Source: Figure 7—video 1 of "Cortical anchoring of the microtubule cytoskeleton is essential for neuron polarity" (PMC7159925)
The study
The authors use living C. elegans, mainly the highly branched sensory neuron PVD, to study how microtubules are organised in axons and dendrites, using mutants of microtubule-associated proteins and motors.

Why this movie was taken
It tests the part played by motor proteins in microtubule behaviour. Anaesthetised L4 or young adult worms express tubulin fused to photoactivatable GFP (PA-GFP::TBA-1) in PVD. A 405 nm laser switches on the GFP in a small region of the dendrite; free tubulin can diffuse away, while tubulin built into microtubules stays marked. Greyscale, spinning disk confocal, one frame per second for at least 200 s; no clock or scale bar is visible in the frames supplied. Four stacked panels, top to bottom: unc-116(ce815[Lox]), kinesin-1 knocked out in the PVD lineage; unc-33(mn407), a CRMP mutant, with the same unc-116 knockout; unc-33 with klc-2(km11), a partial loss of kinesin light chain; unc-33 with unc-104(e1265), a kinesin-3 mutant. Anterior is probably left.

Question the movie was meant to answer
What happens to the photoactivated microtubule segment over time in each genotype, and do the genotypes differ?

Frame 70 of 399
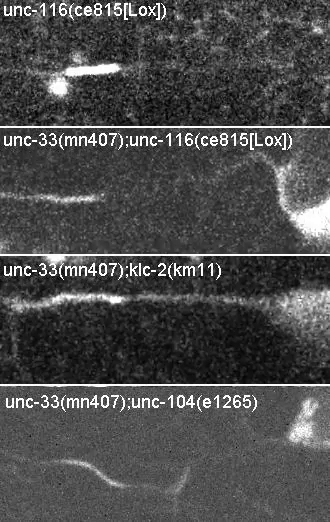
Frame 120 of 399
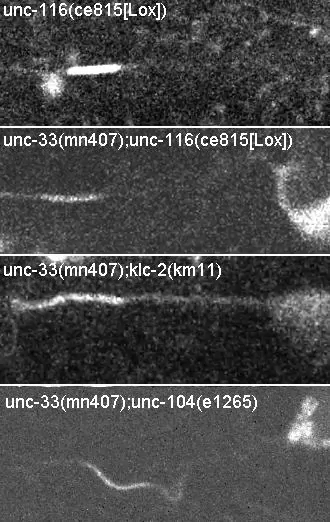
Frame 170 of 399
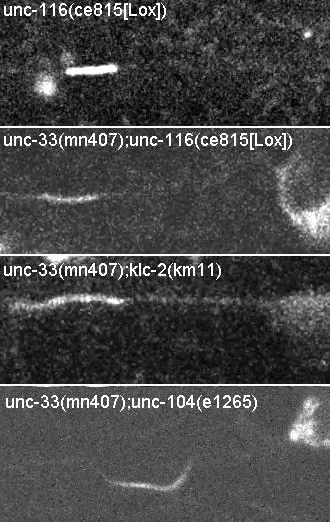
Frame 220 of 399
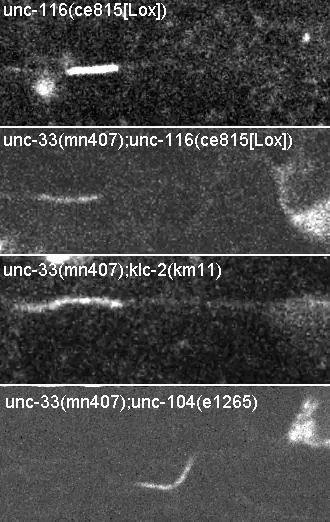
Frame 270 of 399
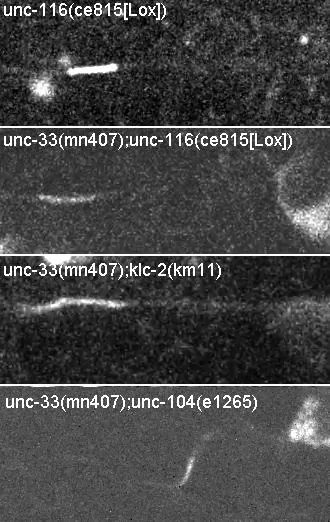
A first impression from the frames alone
Almost the whole labelled bundle leaves, with little sign of a stationary microtubule fraction. Once the trailing edge has passed the bend (by about frame 170), the activated stretch falls close to background, with at most a faint line. If kinesin-1 slid microtubules along fixed neighbours, some labelled tracks should stay behind. Near-complete departure suits pushing against the cortex or another non-microtubule anchor, or a stationary set too sparse or too short-lived to see. Inference: a cortex-anchored plus-end motor would drive microtubules minus end first, so soma-ward motion predicts that the moving polymers are plus-end-out in this dendrite.

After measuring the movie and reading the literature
Marked microtubules leave; almost none stay behind
In one worm neuron that cannot anchor its microtubules, nearly all the long-lived microtubules marked in a stretch of dendrite move out of it, though not as one rigid block, so there is little sign there of fixed microtubules that kinesin-1 could push against.

The tests that would show what kinesin-1 pushes against cannot be run on these movies: polarity of the moving polymers, a tail-site mutant, two-spot activation. What follows is an observation in one unc-33;unc-104 cell, with the mechanism untested.

Photoactivation marks all microtubules in a short piece of dendrite. If kinesin-1 moved some by walking on long-lived stationary neighbours there, the equally marked neighbours should stay. They do not. With duplicated frames removed, the activated stretch falls from 556 units at 12-16 s to 37 at 85-125 s, against 34 before activation. A 5% stationary fraction would read about 52. The baseline is short, noisy and may bleach, so I allow 0-8% stationary, 17% at the extreme. The moving segment keeps roughly three quarters of the label, and the soma does not drift.

Repeats are limited. Of three other anchor mutants in Figure 6-video 2, one cell each, unc-119 empties well, unc-33 only within a loose limit, and unc-44 cannot be judged. In four of four cells with static label the same measure finds 42-103% still in place. One is unc-33;unc-116, so rapid turnover is a poor explanation.

Several measurements go against a simple cortical-gliding picture. The label does not move as a rigid block: a faint streak runs ahead at 16-28 s while the main segment retreats, and the edges advance unequally. Relative motion of this kind is what microtubule-on-microtubule sliding among mobile microtubules would give. The segment also steps back, at 59-63 s with both halves moving together, and buckles at the branch, suggesting elasticity or opposing motors. The predicted polarity agrees with published comets, about 80% plus-end-out in unc-33, but that value is unchanged without kinesin-1, so it tests nothing about the motor.

The source paper shows this kymograph in Fig 7A, emptied stretch included, plots speeds only, and leans toward microtubule-microtubule sliding while noting that the light-chain requirement does not fit. The nearest precedent is vertebrate neurites, where membrane-recruited dynein moves 84% of converted label retrogradely and leaves 6% stationary; Yan et al. already proposed kinesin-1 gliding plus-end-out microtubules out of worm dendrites. What is new is only a number for one dendrite. It weighs against a large stationary track in that stretch; it does not choose between a cortical anchor, mutual sliding, and force applied elsewhere.

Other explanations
1. Microtubule-microtubule sliding among mobile microtubules, with no member fixed: each moves relative to the others, or a minority serves as track and also leaves. For: relative motion of streak and main segment, unequal edge speeds, about 20% opposite-polarity comets. Against: no sustained distal-moving partner was seen; net soma-ward force needs some support. About 30%.
2. Partly cross-linked array pushed or pulled from outside the activated stretch (soma, branch, distal dendrite). For: both halves step back together at 59-63 s; buckling at the branch (frames 114-120). Against: the array is not rigid. About 25%.
3. Local sliding on a sparse stationary set. For: up to 8% (cap 17%) is allowed; a thin trail fades after departure. Against: residue equals the pre-activation level. About 10%.
4. Stationary microtubules that turn over before the segment leaves. For: 921 to 630 early loss in s=40-85. Against: unc-33;unc-116 label persists, though it too drops to 0.42. Under 5%.
5. Artefact of drift, focus, bleaching or display: soma fixed, strips near zero; focus or foreshortening probably dims the segment after about 115 s, not the emptied stretch. <3%.

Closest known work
PMC9635824 (opened, passages), nearest: whole microtubule array flows soma-ward in vertebrate neurites; with dynein recruited to the membrane 84% of photoconverted mass moves retrogradely, 10% anterogradely, 6% stays. Same readout and logic; differs in motor, organism, age.
PMC7159925 (source, opened): same cell and kymograph; residue not measured.
PMC3591006 (opened, passages): kinesin-1 proposed to glide plus-end-out microtubules out of worm dendrites via motor and tail sites; KLCs not needed for DA9 polarity. Same direction and polarity, but a microtubule track.
PMC4739764 (opened, passages): Drosophila kinesin-1 slides antiparallel microtubules both ways; cortical dynein removes minus-end-out ones.
PMC7904166 (opened, opening passages): UNC-33 organises UNC-116-associated bundles in PVD; no such test seen there.
PMC4639704 (abstract opening only): forces in motor-powered bundles.
Left as new: only the number, i.e. a stationary labelled fraction of about 0-8% in one unc-33;unc-104 dendrite moved in a kinesin-1-dependent background.

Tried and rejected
- Rigid, single cross-linked array: my first reading, narrowed after checks showed a leading streak and unequal edge motion.
- Clean repeat in unc-33: downgraded; the result depends on window and baseline.
- Drift: soma shift <=0.1 px. Bleaching alone: emptying follows the trailing edge while the segment stays bright.
- Missed stationary label: spike-in and four static panels argue against it.
- Late 'fraction behind' (up to 0.25): rejected, it includes baseline and the segment's own tail.
- 150-199 s residue: not used, background structures have bleached.
- Literature searches found no direct test of cortical kinesin-1 in PVD.

